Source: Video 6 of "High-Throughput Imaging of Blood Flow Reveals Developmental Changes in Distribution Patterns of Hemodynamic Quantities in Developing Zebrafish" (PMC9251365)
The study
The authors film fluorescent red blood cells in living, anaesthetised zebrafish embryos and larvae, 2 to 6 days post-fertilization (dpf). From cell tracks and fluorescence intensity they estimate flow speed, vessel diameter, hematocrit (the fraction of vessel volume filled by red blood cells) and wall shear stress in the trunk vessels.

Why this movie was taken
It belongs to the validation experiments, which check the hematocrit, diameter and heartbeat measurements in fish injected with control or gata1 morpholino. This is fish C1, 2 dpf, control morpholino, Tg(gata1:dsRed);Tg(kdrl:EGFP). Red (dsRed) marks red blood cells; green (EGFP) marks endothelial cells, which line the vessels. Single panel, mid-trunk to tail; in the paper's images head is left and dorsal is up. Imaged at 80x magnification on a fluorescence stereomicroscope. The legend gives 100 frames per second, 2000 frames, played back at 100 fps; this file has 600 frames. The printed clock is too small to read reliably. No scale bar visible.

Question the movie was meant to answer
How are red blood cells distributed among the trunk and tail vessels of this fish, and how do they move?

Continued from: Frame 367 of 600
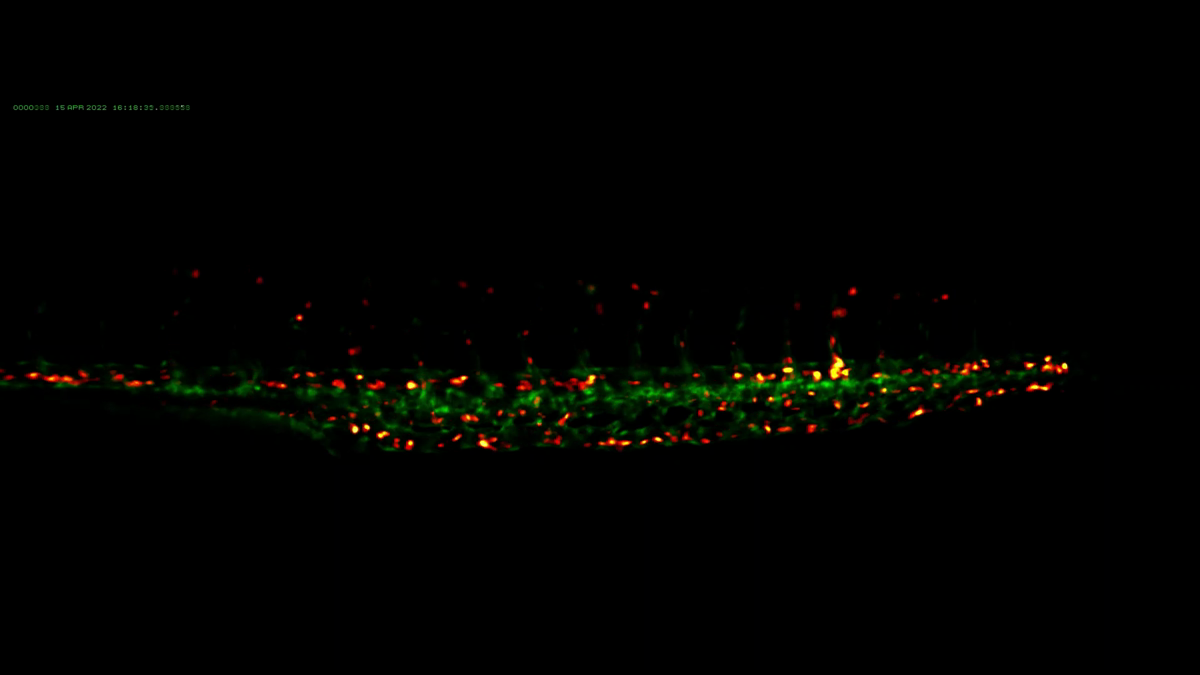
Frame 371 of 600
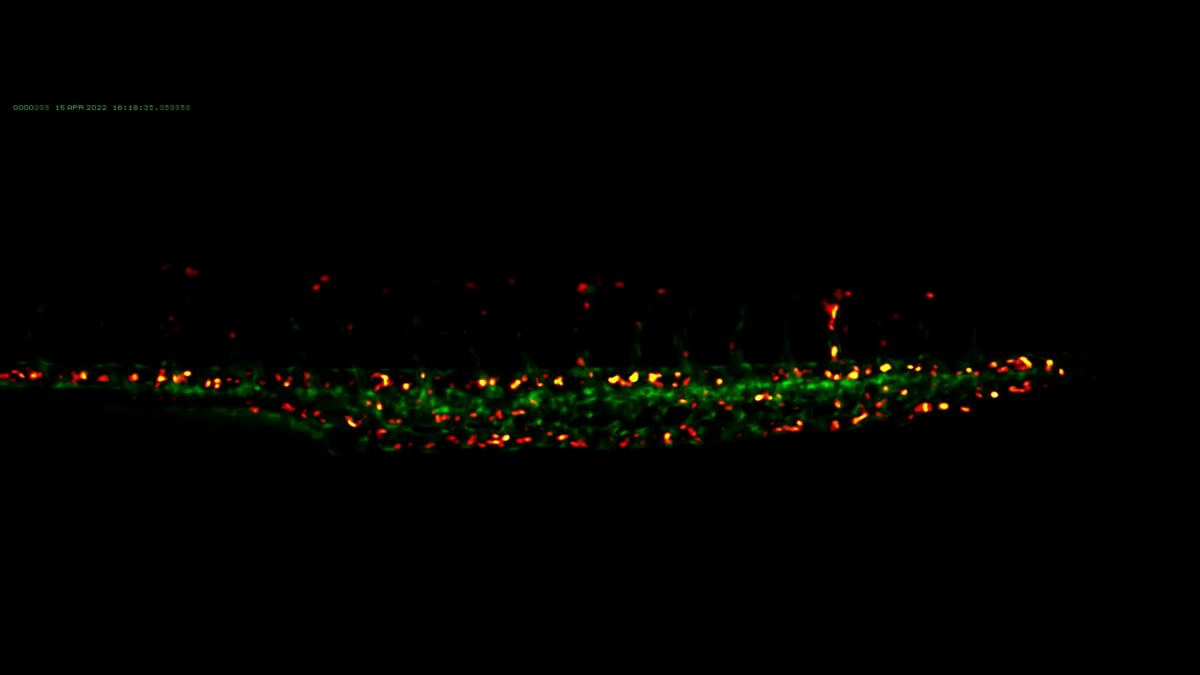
The arterial surge is now dying away, and the intersegmental vessels slow with it. In the favoured tail feeder, the red cells stacked at the mouth enter as a train, climb fastest in their first step and then progressively slow near the dorsal end, while one more cell enters behind them less quickly. Cells climbing two trunk feeders take their largest step first and have almost stopped by the end. The caudal artery decelerates too: a bright tailward group makes shorter steps, and its cells change from drawn out to round. This is probably the late, falling-pressure part of the beat, reaching several feeders together.

Flow away from the artery fades less. Clusters in the ventral vein keep moving headward, and two faint cells descend the branch just tailward of the favoured feeder fairly evenly, as a dorsal-vessel cell drifts headward toward it. That branch is therefore a drain. Vessel compliance may release stored volume here while arterial inflow weakens.

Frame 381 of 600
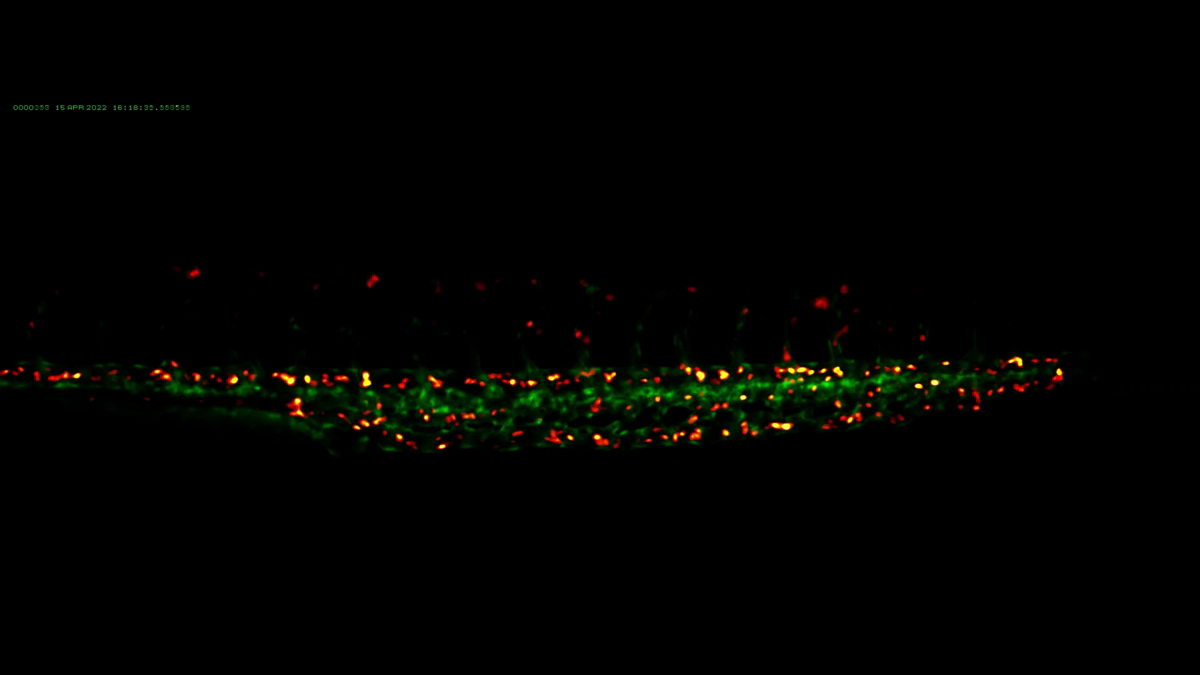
The next heartbeat arrives and pushes a load of red cells from the favoured tail feeder through the dorsal vessel and down its headward neighbour. During the lull, the feeder's last bright cell climbs in small steps and the packed group at its dorsal end only spreads headward. Then the arterial groups surge tailward, the bright cell jumps to the dorsal end, and cells from the group turn into the neighbour and descend quickly, nearly reaching the main vessels. Another cell cluster follows at its dorsal end. The drain's bursts are thus, at least in part, the feeder's own loads passing on.

One branch farther headward, a cell that had almost stopped climbs with the surge, so it was waiting on pressure rather than stuck. Over the front of the plexus, a dorsal-vessel pair moves tailward into the drain that was blocked earlier, opposite to flow near the tail. Dorsal flow direction is therefore local, set by where each feeder finds its nearest drain; other work also reports both directions in this vessel (PMC5747476).

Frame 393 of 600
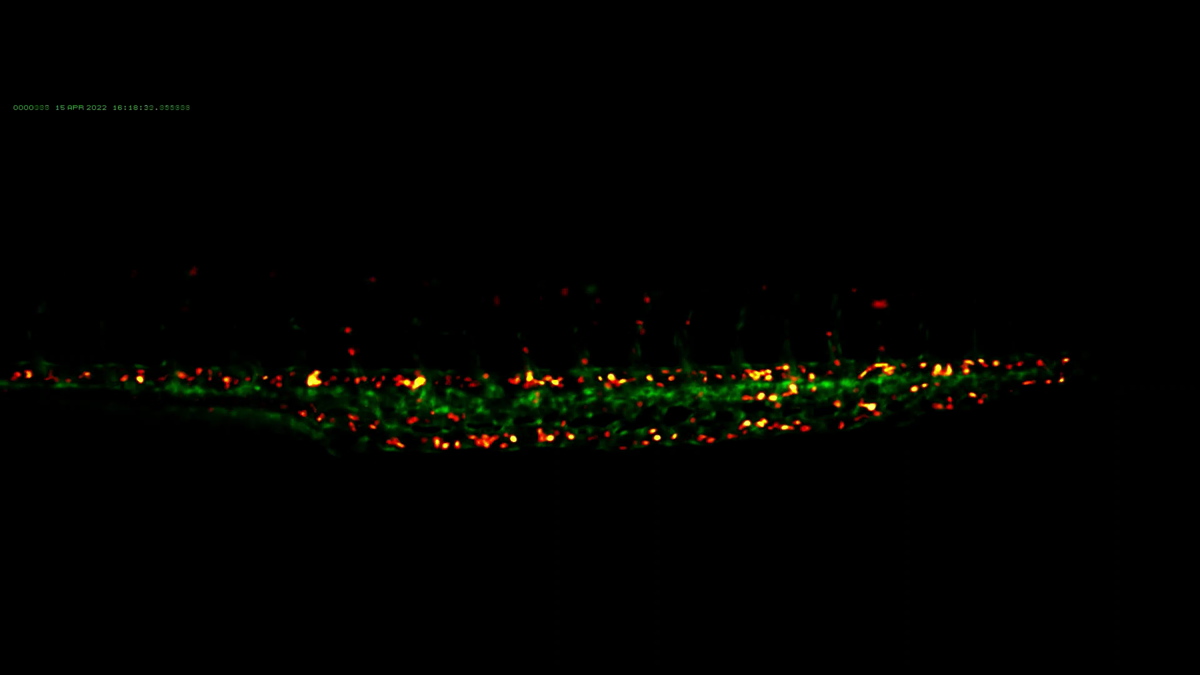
Two overlapping feeders now deliver cells in opposite directions at the favoured tail site. Bright cells climb the main vessel, bend into a short hook at the top, then go headward and descend the neighbouring drain in succession. A fainter pair instead climbs a second vessel that shares the same base, parts from the first halfway up and turns tailward at the top, following another faint cell that descends the next tailward branch. The dim and bright vessels are probably the left and right members of a bilateral pair seen superimposed, although a single vessel that forks could look similar. Each route is then a fixed feeder-to-drain path, so the split need not depend on small pressure changes redirecting cells.

Another pulse passes meanwhile: arterial groups creep, surge while cells jump up the feeder, then slow again. Over the front of the plexus, the tailward-moving dorsal pair has turned into a trunk drain and descends in comparatively modest steps throughout, consistent with damping beyond the feeders.

Red cells also gather in plexus channels beneath the tail drain. This is probably its outlet into the venous network, though overlap with the artery hides the junction.

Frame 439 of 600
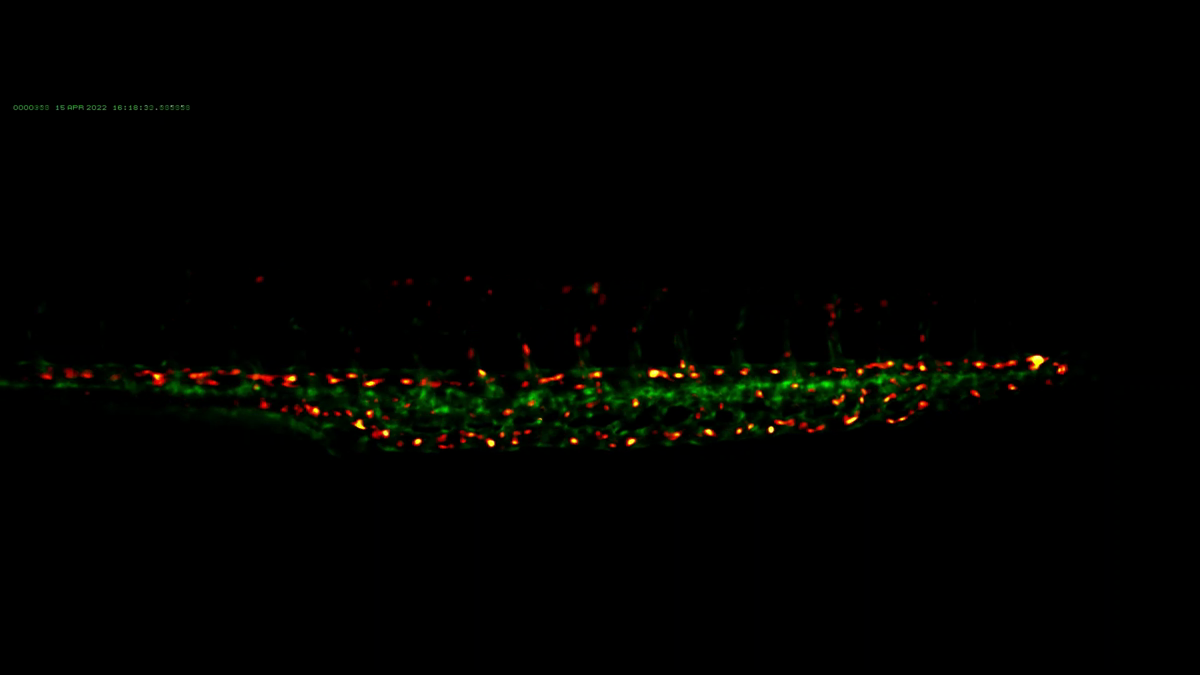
The mid-trunk and tail feeders now carry repeated loads of red cells, so bursty delivery is not peculiar to the favoured tail branch. That branch fills from its arterial end, clears upward to one or two cells, then refills: a bright group stacked at its mouth is followed by a cluster just inside, then by a column near the dorsal end. Over the mid-plexus, another intersegmental position seems to hold a single column, but its cells move both ways: bright ones descend while dimmer ones climb just beside them. A drain and a feeder overlap there, probably from opposite sides of the body. The branch just tailward is a busy feeder, and it passes cells headward along the dorsal vessel into that drain.

Arterial cells are beaded and round midway, then drawn out over the yolk extension at the end, as a lull gives way to a new ejection. A dense arterial group appears near the tail turn, so hematocrit there rises again.

Near the tail tip, the pair that had turned tailward goes down the drain on the feeder's tailward side, in larger steps as the next surge passes.

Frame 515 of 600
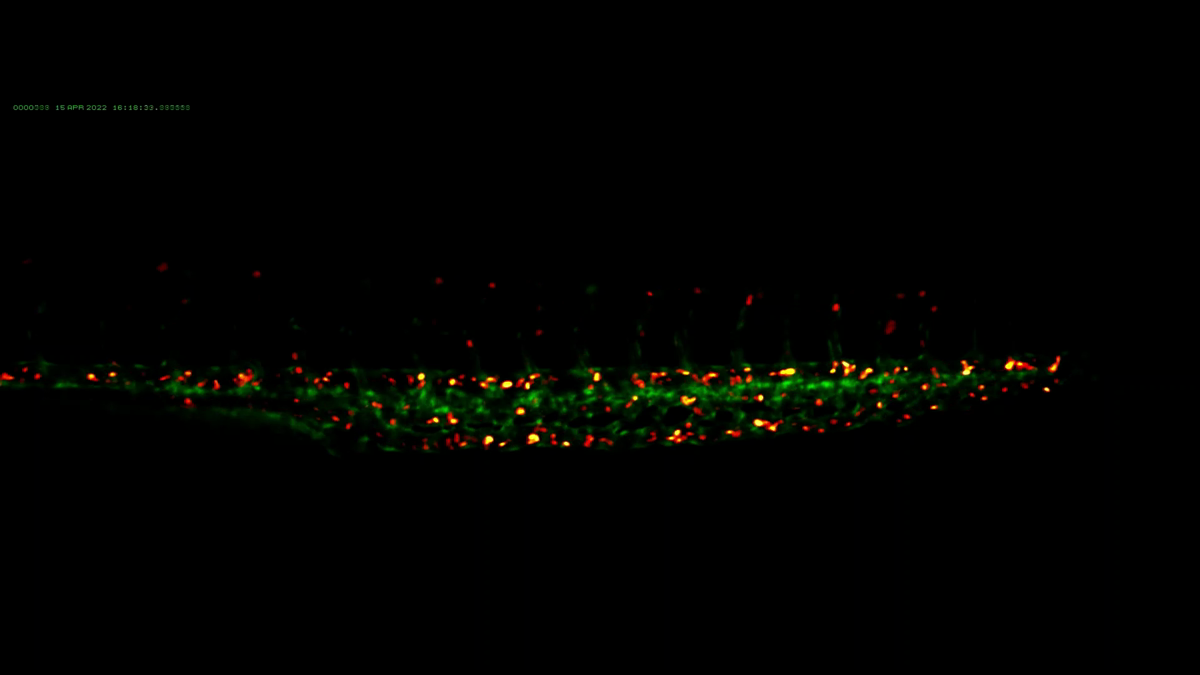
The heart keeps the whole loop in an uneven steady state, and the trunk branches prove as bursty as the tail ones. Where a drain and a feeder overlap over the mid-plexus, the apparent filling and emptying is traffic in both directions: bright single cells come down every beat or so, and late in this stretch a compact clump of several cells climbs the dimmer feeder and moves off headward along the dorsal vessel. The busy feeder just tailward keeps sending up new cells in step with the arterial surges. The branch just headward is a drain, whose few descending cells reflect uneven delivery rather than closure. Branches over the yolk extension briefly carry cells as well, so perfusion extends along the trunk.

The favoured tail feeder reloads again: cells stack near its arterial end, then a single one sits near the top while an arterial cluster gathers below its mouth.

Arterial cells over the yolk extension become drawn out and round again with each beat, which still recurs about every ten frames, so the heart holds a steady rate.

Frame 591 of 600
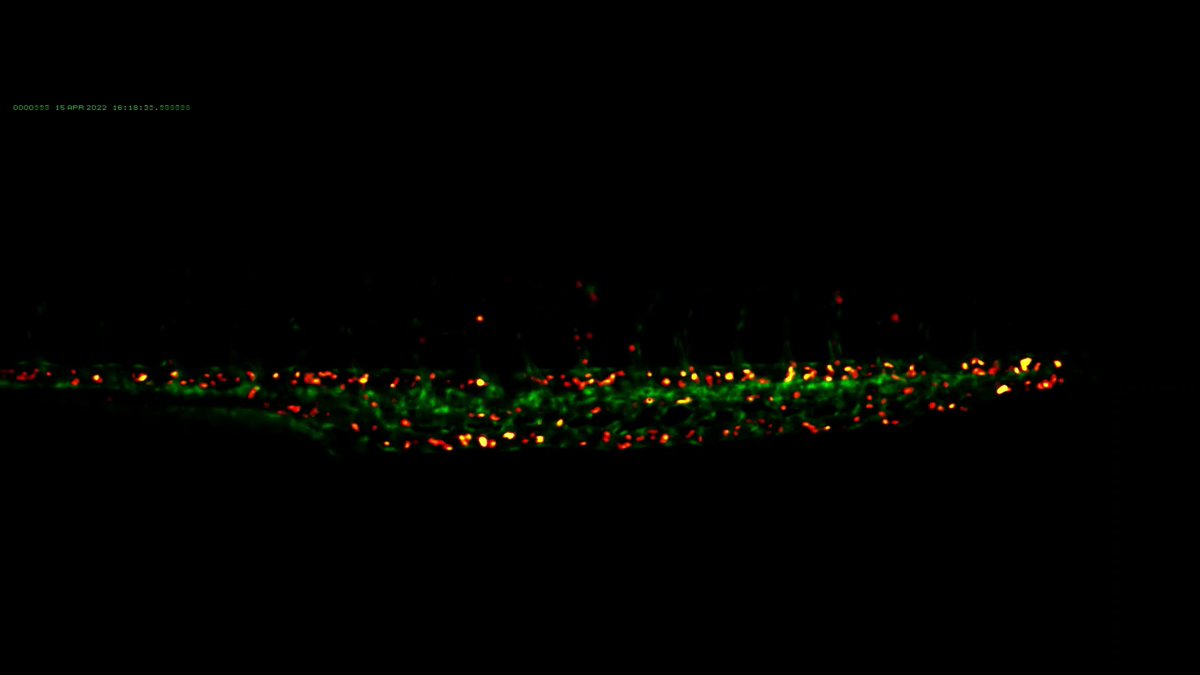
The heart ends this stretch with the main loop still well filled, while the side branches keep trading short loads of red cells. The favoured tail feeder first holds a file of cells from its mouth to mid-height, then a compact group midway with another cell at the top. It nearly clears, refills partway and ends with one clear cell near the dorsal end.

Its headward neighbour, a drain, becomes congested at its outlet. From about frame 553, one or more cells linger at its ventral end for three or more beats and later arrivals join them. At the end they leave as an elongated group that stretches past the artery toward the plexus. The outlet is probably narrow, and the group's path supports drainage to the venous side, though the overlap still hides the junction.

The mid-trunk feeder climbs new columns too, and the overlapping drain and feeder headward of it hold cells at both ends. Over the yolk extension, cells descend a drain late in this stretch, and the branches there finish almost empty.

In the artery, cells are drawn out midway but mostly round at the end, and a short gap opens above the plexus as the tail turn becomes crowded. Hematocrit therefore varies locally and briefly, without visible lasting loss of cells.

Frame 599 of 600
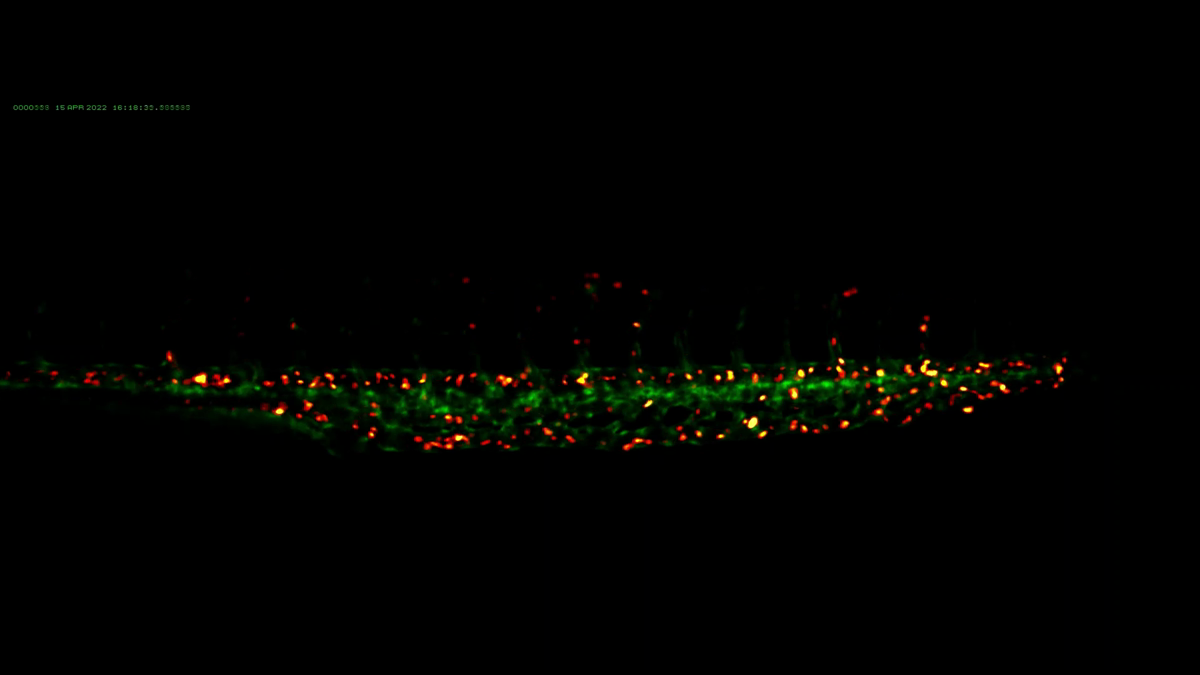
The heart sends one more pulse through the trunk, and it carries red cells from feeders across the dorsal vessel into drains. Over the yolk extension, arterial cells become drawn out, then turn round as a bright group's tailward steps shrink. Cells climb several feeders, quickly in the surge and slowly afterward. Over the plexus, one reaches the dorsal vessel and turns headward. The mid-trunk feeder also sends a cell headward, while its headward neighbour carries another down, as a drain.

The favoured tail feeder reloads, and its leading cells enter the short tailward hook at its top, which earlier bright cells left headward. A cell descends the next tailward branch while cells climb the one beyond, so those two are a drain and a feeder; the drain can receive cells from both sides.

A venous cluster leaving the tail also accelerates and slows while moving headward, so the pulse persists in the vein, probably because the arterial connection is direct.

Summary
The heart drives red cells tailward through the dorsal aorta and caudal artery. They turn directly into the vein at the tail tip and return headward through the caudal plexus. Intersegmental vessels form side loops: feeders climb from the artery, and the dorsal vessel passes their cells into neighbouring drains. From frame 1 to 599, the endothelial framework holds its shape while most red cells inside are continually replaced, so the fish keeps an uneven steady state.

The pulse is regular throughout, one beat per 10.3 frames. Arterial cells nearly stop and then surge more than tenfold faster, while the tail vein varies about threefold and never stops (frames 153–163, 599). Surges also speed cells in feeders and drains (359–371). Some cells lodge and let go: one at a tail drain's outlet (about 109–247) and two that block a trunk drain for about six beats while its feeder runs empty (266–325). At frames 381–393, two superimposed tail feeders send cells to drains on opposite sides. Side branches empty and refill through frame 591. The clock is not legible, but 600 frames with no repeats fit the stated 20 seconds, giving about 2.9 beats per second.

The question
The movie answers this well for distribution, direction and pulsatility, but not for absolute speed or hematocrit. Red cells are abundant in the artery, ventral vein and plexus, but sparse and intermittent in intersegmental and dorsal vessels (frames 1, 163, 359, 599). They move tailward in the artery and headward in the ventral vein (161–163), up feeders and down drains (359–393). Most dorsal segments keep one dominant direction all movie, headward in some and tailward in others. Missing scale, blurring at peak speed and overlapping cells prevent absolute measurement. One control fish cannot validate the hematocrit method, but the paper's other movies give context: the second control fish shows a similar number of red-cell spots per frame (about 143 against 138), and one strongly affected gata1-morpholino fish about 9, with a similar heart rate.

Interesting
1. Lodged cells shut one side loop reversibly. Two cells stop in a drain, its feeder receives almost no cells, and both recover after a surge near frame 326. Other work shows that cells in these fine vessels oppose the entry of more cells (PMC5747476). I am confident of the blockage, moderately of its effect on the feeder, because entry is bursty anyway. Plasma tracers or repeated blockages in longer recordings could test this.

2. The favoured tail feeder is probably two vessels, left and right, seen superimposed: bright cells go headward and dimmer ones tailward (frames 379–399). Confidence is fairly high on the separate routes, moderate on the sides of the body. Confocal depth imaging would settle it.

3. The pulse survives into the tail vein but weakens along it, and peaks there slightly later than in the artery. The direct tail-tip connection may transmit pressure that the plexus damps. Confidence is moderate. Comparing velocity along artery and vein at higher frame rate, then slowing the heart, could test this.

4. Several stationary gata1-positive cells eventually move off (about frames 196, 224 and 247), so at least some were temporarily adherent or lodged rather than resident. Others remain fixed for long periods and could be erythroid precursors. Precursor markers could separate these.

